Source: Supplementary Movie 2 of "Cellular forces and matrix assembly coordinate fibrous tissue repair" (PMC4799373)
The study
The authors embed NIH-3T3 mouse fibroblasts in type I collagen to form small 3D tissues (microtissues) suspended between flexible cantilevers, cut a full-thickness hole in the centre with a microdissection knife, film what follows, and test what cell proliferation, contractility, migration and matrix do in it.

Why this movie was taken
It is the proliferation test. According to its caption the microtissue is in aphidicolin (30 µM), a drug that blocks cell proliferation. The drug is not labelled in the frames, and the two-panel layout would also fit the paper's cell-migration movie, so the treatment is not fully certain. Left: transmitted light (phase contrast in the methods). Right: fluorescence of the same field, most likely Hoechst-stained nuclei, the label the methods give for wide-field imaging; no label in the frame confirms it. One image every 30 min, clock from 0.0 to 24.0 h after injury. Scale bar 100 µm.

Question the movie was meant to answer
How do the gap and the surrounding tissue behave over 24 h when cell proliferation is inhibited?

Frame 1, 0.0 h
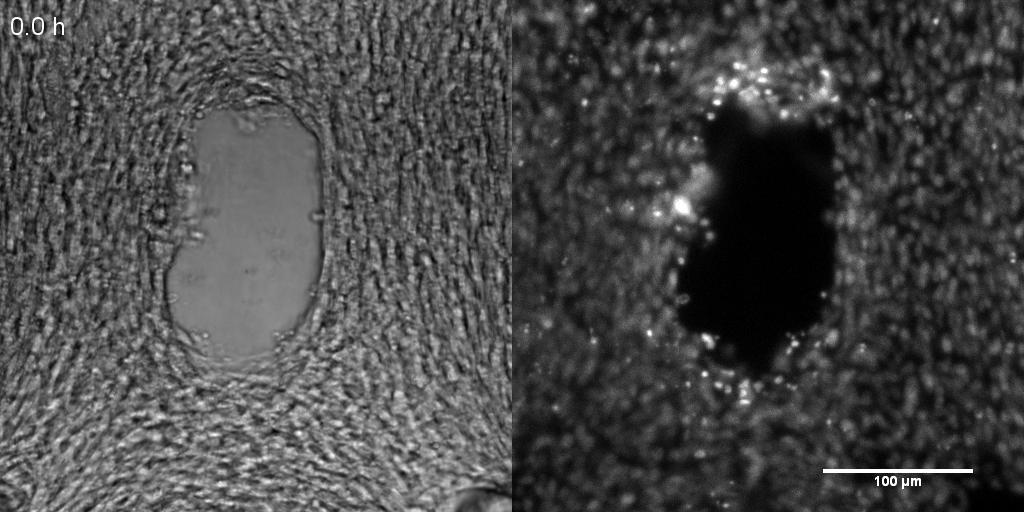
The tissue is a dense sheet of 3T3 fibroblasts in type I collagen, held under tension because the cells pull on the matrix through actomyosin and integrin adhesions while the cantilevers resist. That pull aligns cells and fibres: along both flanks of the wound the fibroblasts run parallel to its long axis, and near its two ends they curve around it. There is no epithelial sheet here to slide across, so closure would have to come from fibroblasts moving along or around the edge, from contraction, from new matrix, or from added cells. Aphidicolin inhibits replicative DNA polymerases (PMC6245447) and would test the last of these, but it is probably absent here. The companion films match captions two numbers away from their own, and by that order this one is the study's cell-migration film, with Hoechst-stained nuclei.

Just after cutting, the gap is an open oval about 100 by 170 µm, empty of cells and of nuclear signal. Its mostly smooth, rounded outline suggests that tension has already drawn the cut edges back, though the recoil itself was not filmed. Small, very bright bodies cluster at both ends and at a ragged spot on one flank; if the stain is Hoechst, these are probably condensed nuclei and debris of cells killed by the knife. Farther out, dimmer nuclei fill the tissue densely, a large reserve of existing cells.

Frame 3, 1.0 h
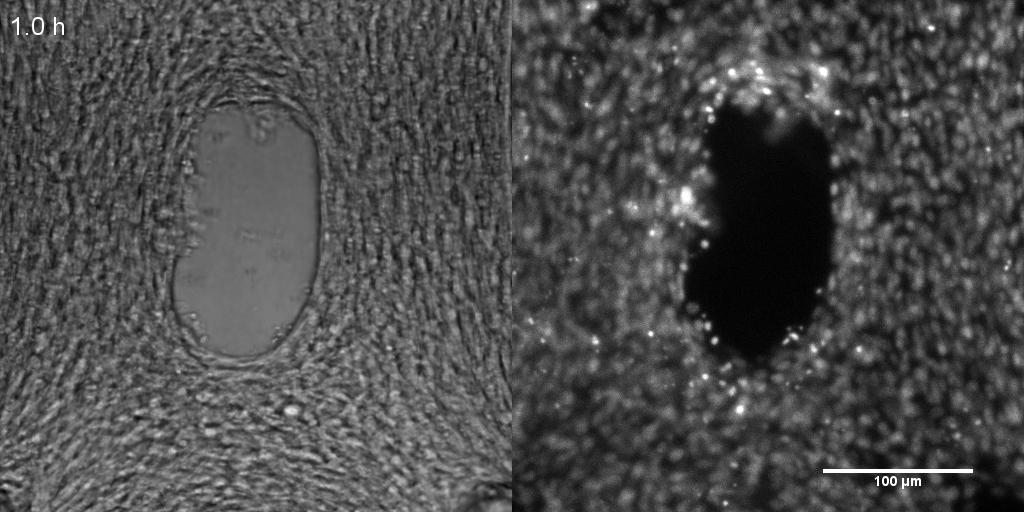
The tissue is drawing its flanks together as a whole while the wound margin tidies into a taut, continuous border. Fibroblasts well outside each flank have already shifted about 3 µm toward the gap, and this accounts for nearly all of the 4-5 µm of narrowing, so the first closure is bulk contraction rather than cells advancing past the edge. The cut probably lets cells that were already pulling shorten their matrix further.

At the end that was frayed just after cutting, the edge is now a smooth arc, with thin strands and elongated cells running along it rather than into the gap. The smooth flank has lost its protruding rounded body, while the knife-damaged flank stays ragged. Rim cells are probably re-adhering and pulling along the edge, straightening loose collagen; passive settling of the tensed matrix could do the same, and a small focus change may sharpen the outline.

The gap's length barely changes. One hour is too short for division to supply many cells, so this says little about proliferation. The surrounding nuclei look brighter, more likely from dye uptake or focus than from added cells.

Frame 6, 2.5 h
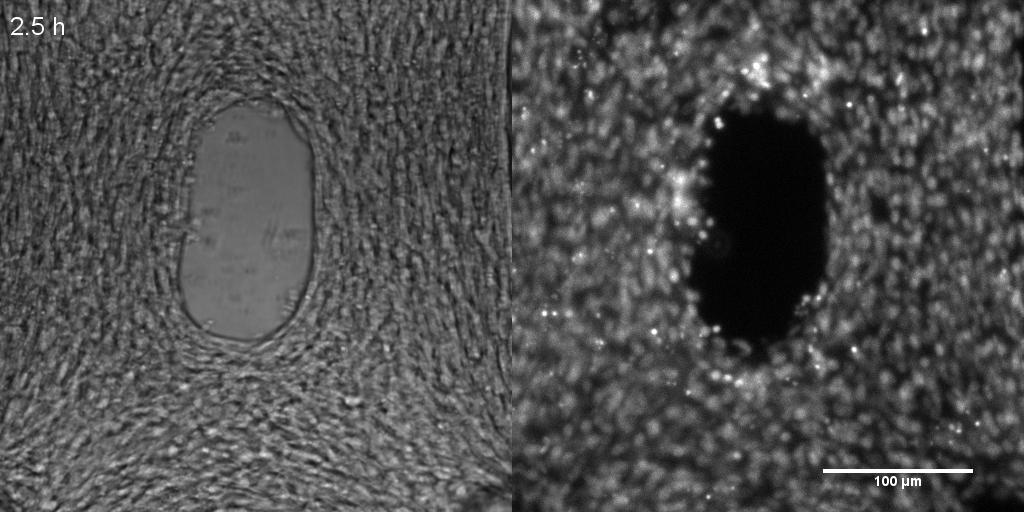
The tissue has begun to close the gap slowly, by straightening its border, drawing in one end and pulling its flanks together. The end without the loose tuft has advanced by roughly 10-15 µm, while the flanks have come in by only a few micrometres, leaving a more regular oval about 160 by 90 µm. Since the cut, tissue behind both flanks has shifted inward by about 3-5 µm, so bulk contraction supplies at least half of the narrowing. The tuft hanging into the opposite end has gone by 2.0 h, probably drawn back into the margin or shed. The knife-damaged flank is also straighter, though bright, rounded bodies still sit along it.

No cells appear to crawl out alone into the open space. Fibroblasts and fibres curve around both ends, and some rim nuclei lie elongated along the edge, which fits circumferential tension from rim cells pulling on one another and on collagen. Cells travelling along the edge could add to this. At the advancing end, nuclei look sparse just behind the border, so cytoplasm or matrix may lead them. Division is unlikely to drive a change this early.

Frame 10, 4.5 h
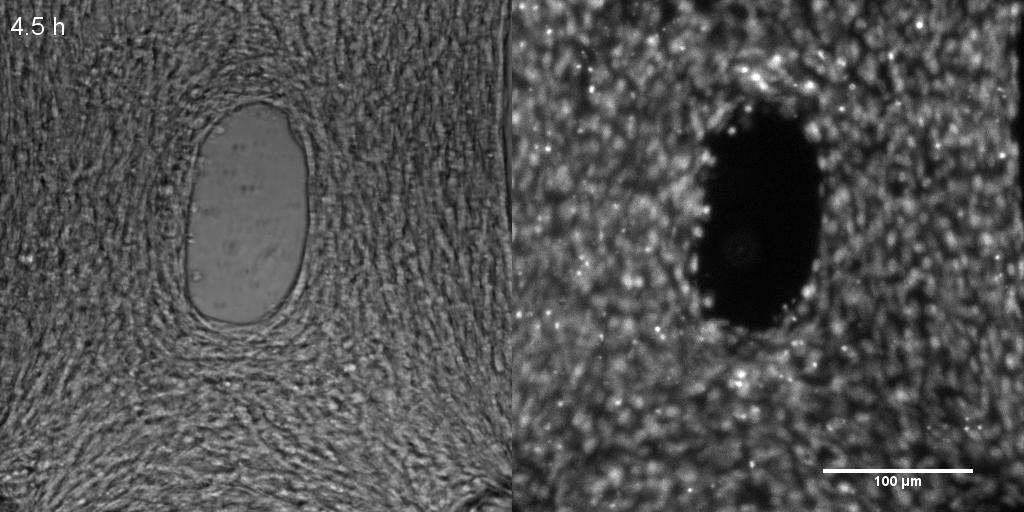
The tissue is now closing its gap by building a band of circumferentially aligned fibroblasts and matrix around it. The opening shrinks from about 160 by 90 to 150 by 80 µm. The same end still leads, advancing roughly 10 µm, while the opposite end barely moves and each flank comes in by about 4-5 µm. Tissue behind each flank also moves in by 2-4 µm, so about half of the narrowing is the whole flank being pulled across. Behind the leading end the tissue moves only about 2 µm, so most of that advance is new rim.

At the leading end, concentric cells and fibres occupy a deeper zone, and nuclei now sit close to the border, so cell bodies follow the edge. The bright cluster behind this end stays nearly in place as the edge moves away from it, which argues against the tissue simply sliding inward as a block there. Fibroblasts probably travel along and around the rim while contracting it, although local stretching could also widen this distance.

The damaged flank loses its bright patch by 4.0 h, through clearance, shedding or dispersal, and a straighter row of nuclei remains. No division is discernible, and existing cells look sufficient for this step.

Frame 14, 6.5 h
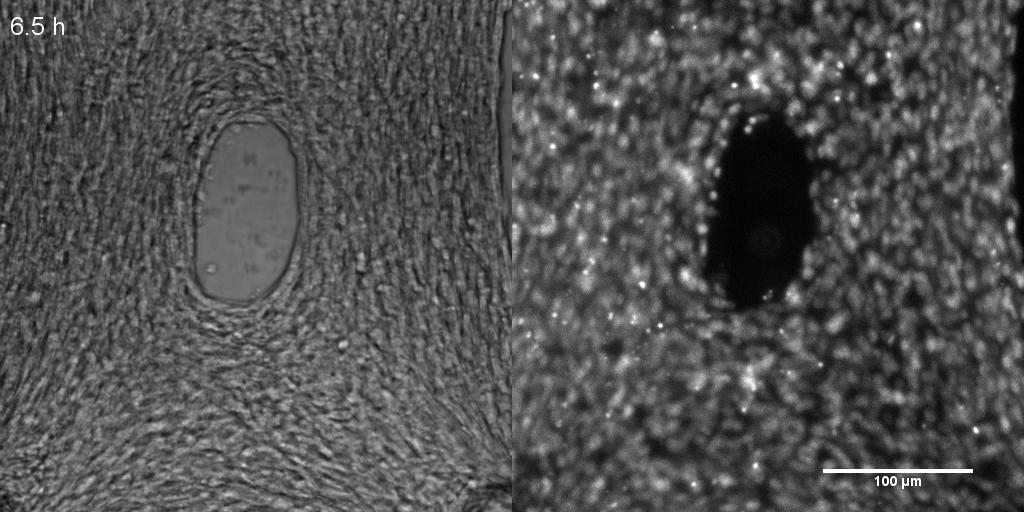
The tissue is now closing the gap faster, and from both ends. The opening shrinks from about 150 by 80 to 120 by 70 µm, a loss of nearly a third of its area, compared with about a sixth over the previous two hours. The lagging end has caught up, advancing about 12-14 µm, mostly after 5.5 h, while each flank comes in by about 5 µm, roughly half of it shared by the tissue behind. Rim tension could explain the ends' lead, because a contractile band pulls inward hardest where it curves most.

Behind the newly active end, the bright cluster moves only a few micrometres while fibroblasts and fibres fill a deepening arc ahead of it. This repeats the earlier pattern at the other end and strengthens the case for cells moving along the rim, probably building or pulling matrix with them. Nuclei now follow the curve there in a close row.

Two small bright bodies at this end merge and separate again; they were already distinct at 5.5 h, so overlap is likelier than division.

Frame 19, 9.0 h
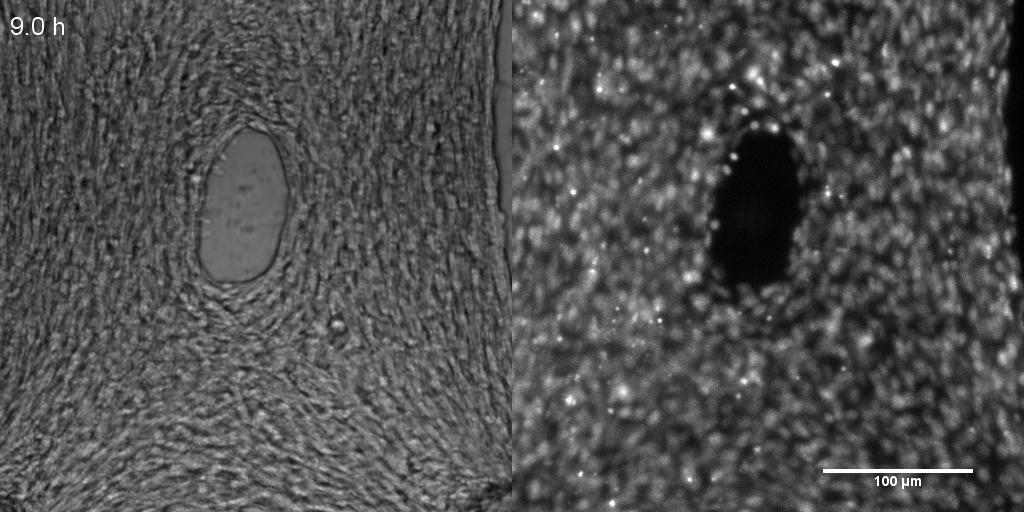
The tissue keeps closing its gap as an inward-moving rim, but more slowly. The opening shrinks from about 120 by 70 to 103 by 57 µm, losing about 30% of its area over two and a half hours, and the average edge speed falls from about 3.5 to 2.5 µm per hour. The end that led at first leads again, advancing about 14 µm, mostly after 7.5 h, against roughly 5 µm at the other. This alternation suggests that the two ends advance semi-independently.

Nuclei now form a curved layer behind the leading end, where they were sparse, so cells fill the new rim along with any matrix. Thin nuclei along one flank lie parallel to the edge, as expected for stretched or travelling fibroblasts. Tissue behind that flank moves inward by about 3 µm and tissue behind the opposite one by about 1 µm, so bulk contraction still supplies about half of the narrowing, mostly from one side.

Bright bodies at the other end spread along the border, probably carried by moving cells. No division is recognisable, though 30 min sampling and crowding could hide some.

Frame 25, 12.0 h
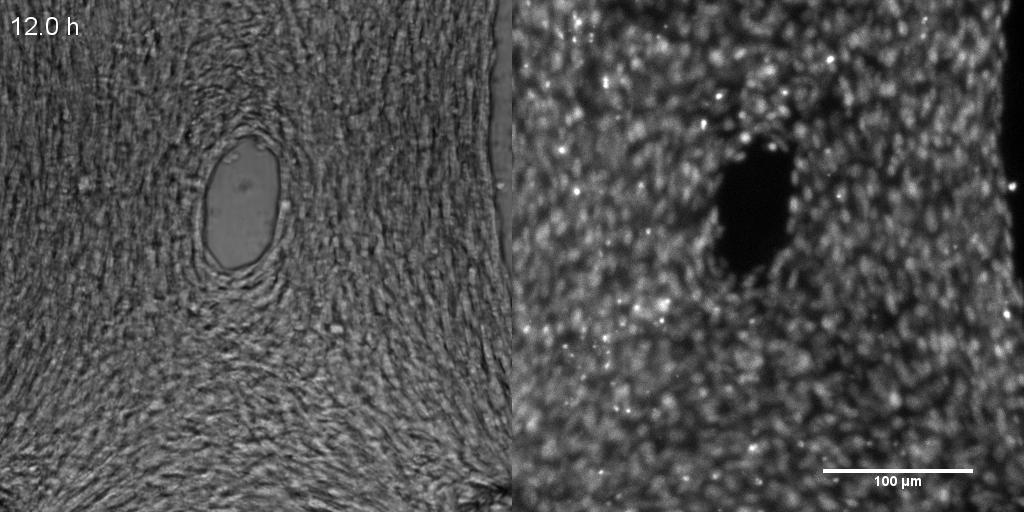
The tissue keeps closing its gap, but loses area at only a little over half the earlier rate. The opening shrinks from about 103 by 57 to 89 by 49 µm, losing nearly 30% of its area in three hours. A shorter rim explains only part of this, since the average edge speed also falls, to somewhat under 2 µm per hour; stiffening of the compacted collagen or slower cell movement are possible reasons.

The ends alternate again: the long-time leader advances about 8 µm, mostly by 10.5 h, then stalls, while the other gains about 5-7 µm, much of it after 11 h. Each flank comes in about 5 µm, but the tissue behind and the nearby outer border draw in only about 1-2 µm, so bulk contraction now supplies the smaller share of the narrowing.

Rim nuclei along both flanks and around the leading end lie stretched along the edge, and parts of the border run nearly straight between shallow corners, as expected of taut cells and fibres cutting across a curve. Away from the gap one cell rounds up brightly at 10.5 h and is flat again by 11.0 h. This could be mitotic rounding, though its chromosomes are not resolved. Rearrangement of existing cells remains the simplest source of closure.

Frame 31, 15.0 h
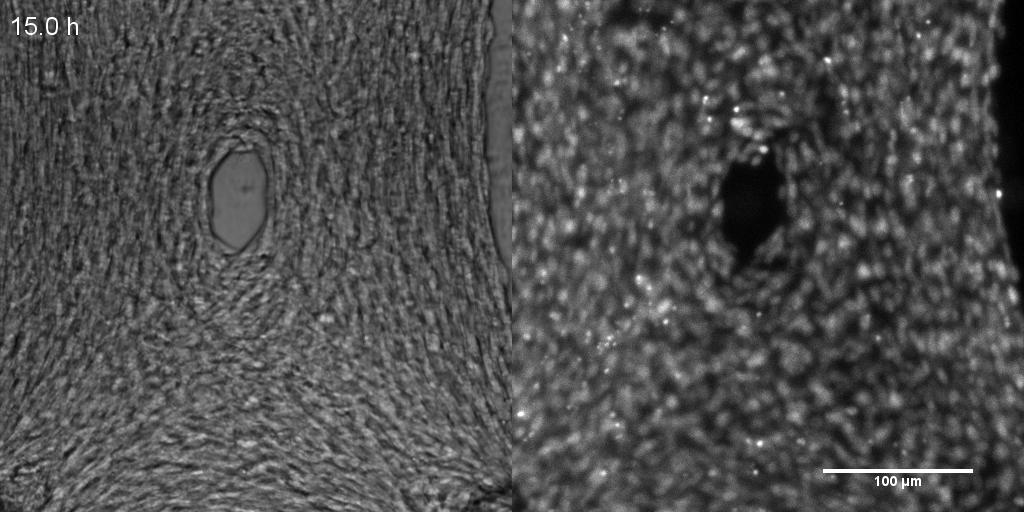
The tissue closes its gap slightly faster again: the rim shrinks the opening from about 89 by 49 to 69 by 39 µm, nearly 40% of its area in three hours. The average edge speed rises to about 2 µm per hour, still below its early peak, so the earlier slowdown was not the onset of arrest by stiffened collagen. The long-time leading end advances about 12 µm. A thin layer spans it first, carrying the free edge most of the way between 12.5 and 13.5 h, and the denser margin behind catches up after 14.0 h. The other end gains about 8-10 µm, mostly by 14 h.

The border is now an angular polygon with a pointed leading end, as expected if taut cells and fibres span corners as short chords. Just behind that point lies a gap in the nuclear signal, so thin cell processes or matrix probably bridge the corner before cell bodies fill it. The flank nearest the outer border moves in about 7 µm, while that border and the tissue between move only about 3 µm, so most of this flank's advance is new rim and the rest bulk contraction.

Bright bodies gather into a patch behind the other end, probably debris or condensed nuclei swept together. Division remains unrecognisable.

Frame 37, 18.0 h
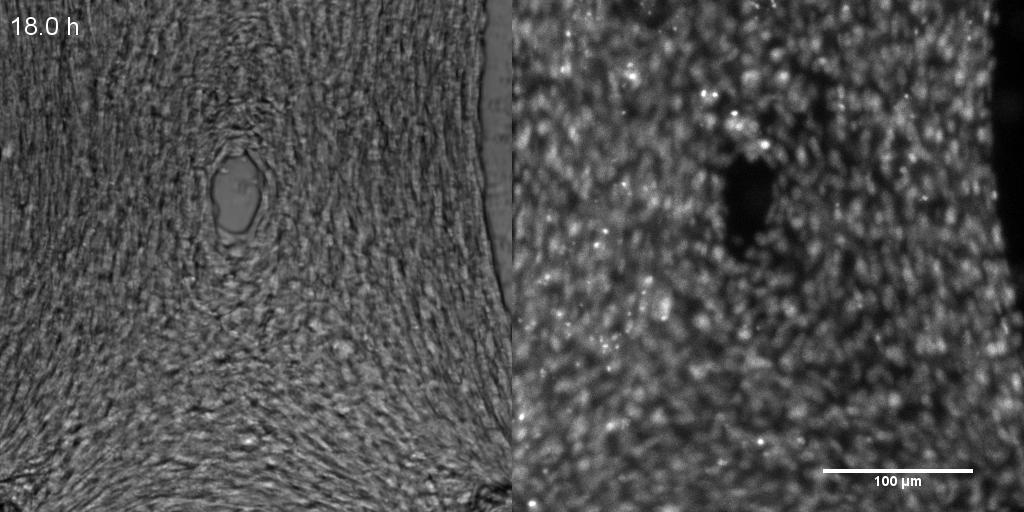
The tissue is still closing its gap, now mainly along its length. The opening shrinks from about 69 by 39 to 51 by 34 µm, a loss of roughly 35-40% of its area, leaving about a tenth of the original gap. The long-time leading end advances about 12-13 µm, mostly after 16.5 h, against 3-6 µm at the other. The flanks together come in only about 5-6 µm, most of it on the side nearest the visible outer border, as expected if rim tension pulls hardest where the edge curves most.

The pointed corner has become a blunt arc and nuclei have gathered around it, partly filling the earlier nuclear gap. This supports the idea that processes or matrix bridge a corner first and cell bodies follow. Many nuclei there look rounder, perhaps because cells are turning or crowding, though focus could contribute.

The bright bodies behind the other end string out and regroup, probably carried by neighbouring cells. A few cells away from the gap round up brightly for about half an hour, at 15.5 and 17.0 h, and flatten again; the first is followed by two bright bodies side by side. These are probably dividing cells, although their chromosomes are not resolved. They are too few and too far from the rim to explain its advance.

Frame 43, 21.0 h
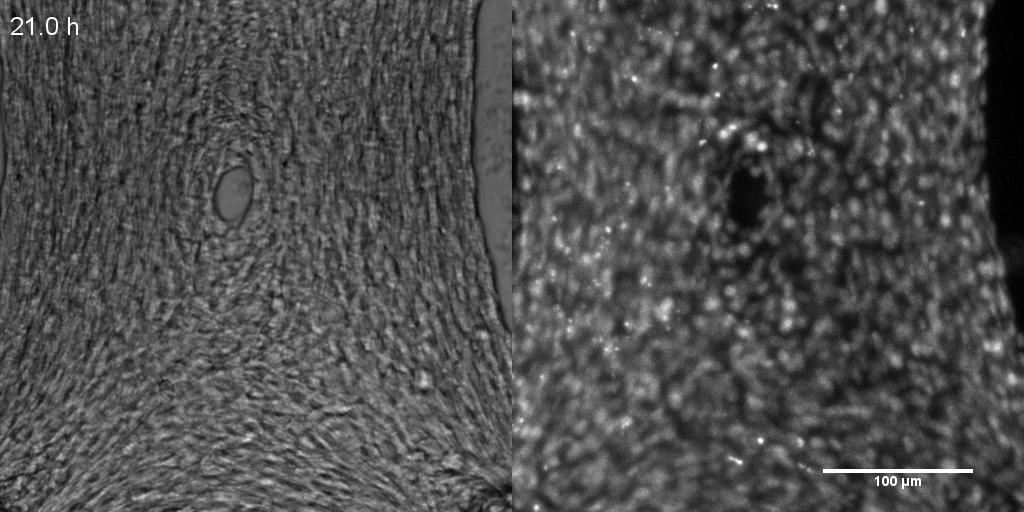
The tissue keeps closing its gap with no sign of running short of cells. The opening shrinks from about 51 by 34 to 38 by 26 µm, losing roughly 40-50% of its area and leaving about 5% of the original. The average edge speed is unchanged, so the smaller area lost mainly reflects a shorter rim.

The ends now advance nearly equally, about 6-8 µm each. The flank nearest the visible outer border comes in about 5 µm, and that border moves similarly, while the opposite flank barely shifts. The tissue's other outer border also enters view, so its waist is narrowing from both sides, probably through bulk contraction.

Nuclei close the notch at the long-time leading end, and the border rounds into a smooth oval, supporting the idea that cell bodies follow a bridged corner. At the other end, dim nuclei now lie between the bright bodies and the edge, so cells fill the new rim there too. Another cell well away from the gap rounds up brightly at 21.0 h, possibly in mitosis. No division is recognisable at the rim, though defocus and crowding could hide some.

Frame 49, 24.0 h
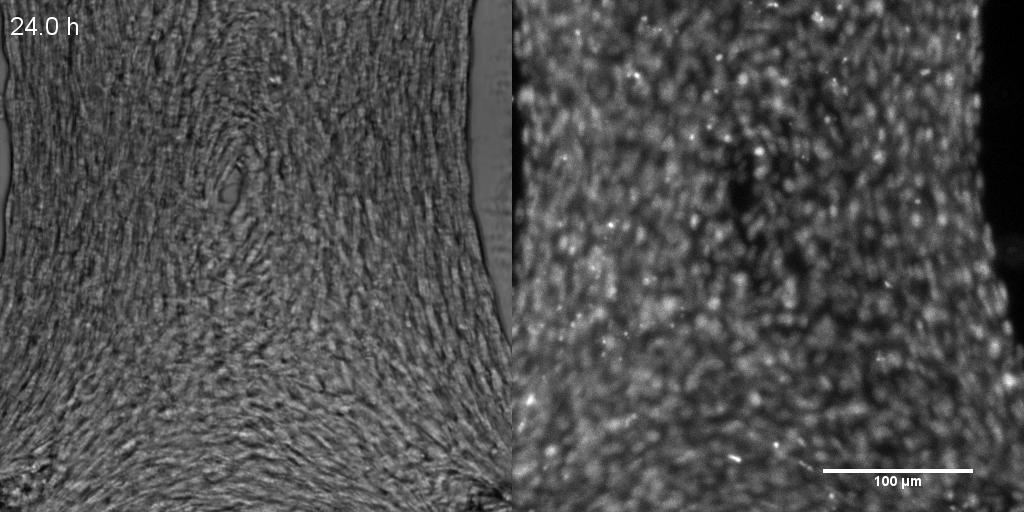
The tissue has almost closed its gap, mainly by drawing its sides together. The opening falls from about 38 by 26 to roughly 27 by 14 µm, leaving around 2% of the original area. Both flanks now contribute most, together coming in about 10 µm. The oval turns pointed by 22.0 h and then slit-like, so the sides are being drawn together rather than the ends simply rounding inward. Both outer borders also draw in by about 3 µm, so bulk contraction probably supplies part of this.

After 23.0 h the part of the opening nearest the bright bodies fills with faint texture, while a clear patch about 12 µm across remains. No nuclei lie inside either part. Thin processes or matrix may be spanning the covered part at some depth, but blurred edges could look similar. Beyond the long-time leading end, slender nuclei flank a nucleus-poor streak, perhaps a seam still filling with cells. The bright cluster at the other end disperses or is cleared.

Rearrangement and contraction of existing fibroblasts, probably with new matrix, look sufficient for near-closure in 24 h. This film alone cannot exclude a contribution from division, because it has no proliferation marker and the drug was probably not present.

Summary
Fibroblasts in this microtissue pull on collagen against the cantilevers, and they close the full-thickness gap as a continuous rim, without visible solo migration into the space. At 0.0 h the opening is about 100 by 170 µm, with bright, probably damaged nuclei around it. By 4.5 h fibroblasts and fibres form a circumferential band, and the opening is about 80 by 150 µm. The ends then advance in alternating bouts, fastest between 4.5 and 6.5 h, reducing it to 57 by 103 µm at 9.0 h, 34 by 51 µm at 18.0 h and roughly 14 by 27 µm at 24.0 h, about 2% of its original area.

Two processes share the work. From the first hour the tissue behind both flanks moves steadily inward, 15-25 µm per side by 24.0 h, and this bulk contraction supplies nearly half of the narrowing. Lengthwise, the tissue behind the ends follows much less, so most of that closure is new rim filled by existing cells. In a companion film of another tissue with labelled collagen, nuclei likewise fill the ends of the gap while the original collagen edge there stays almost in place. New matrix is therefore likely, but forces and matrix are not reported here.

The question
The gap closes almost completely over 24 h, becoming a narrow remnant with a small clear patch, while surrounding fibroblasts align around it and the tissue's waist narrows. The 0.0, 4.5, 9.0, 18.0 and 24.0 h frames show this.

The movie answers how gap and tissue behave, but it probably does not test proliferation. The companion films match captions two numbers away from their own, so this one fits the cell-migration experiment, most likely without aphidicolin. A few cells far from the gap round up briefly at 10.5, 15.5, 17.0 and 21.0 h, as dividing cells do; they are too few to explain the rim's advance, and crowding could hide others. The aphidicolin film is probably one of two phase-only companions. Both close fully within 24 h, one by about 15 h, so closure without proliferation is likely, but neither is labelled with its treatment.

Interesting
First, the tissue narrows as it heals. Between 7.5 and 24.0 h one outer border moves in roughly 17 µm while the neighbouring gap flank moves about 34 µm, so closure partly trades wound width for tissue width. I am sure of the movement, less of its cause. Tracking embedded beads and cantilever deflection, with uninjured controls, would test it.

Second, thin processes or matrix may bridge sharp corners before nuclei arrive: a thin layer spans the leading end by 13.5 h, its nucleus-poor notch at 15.0 h fills by 21.0 h, and a streak remains at 24.0 h. Confidence is moderate, because focus could hide nuclei. Confocal imaging of membranes, nuclei, collagen and fibronectin would show what leads.

Third, fibroblasts keep a curved, partly transverse pattern around the nearly closed gap at 24.0 h, against longitudinal flanks. The pattern is clear, but whether it is a lasting, mechanically weak scar is a guess. Longer filming, second-harmonic imaging of collagen and stretching to failure would tell.

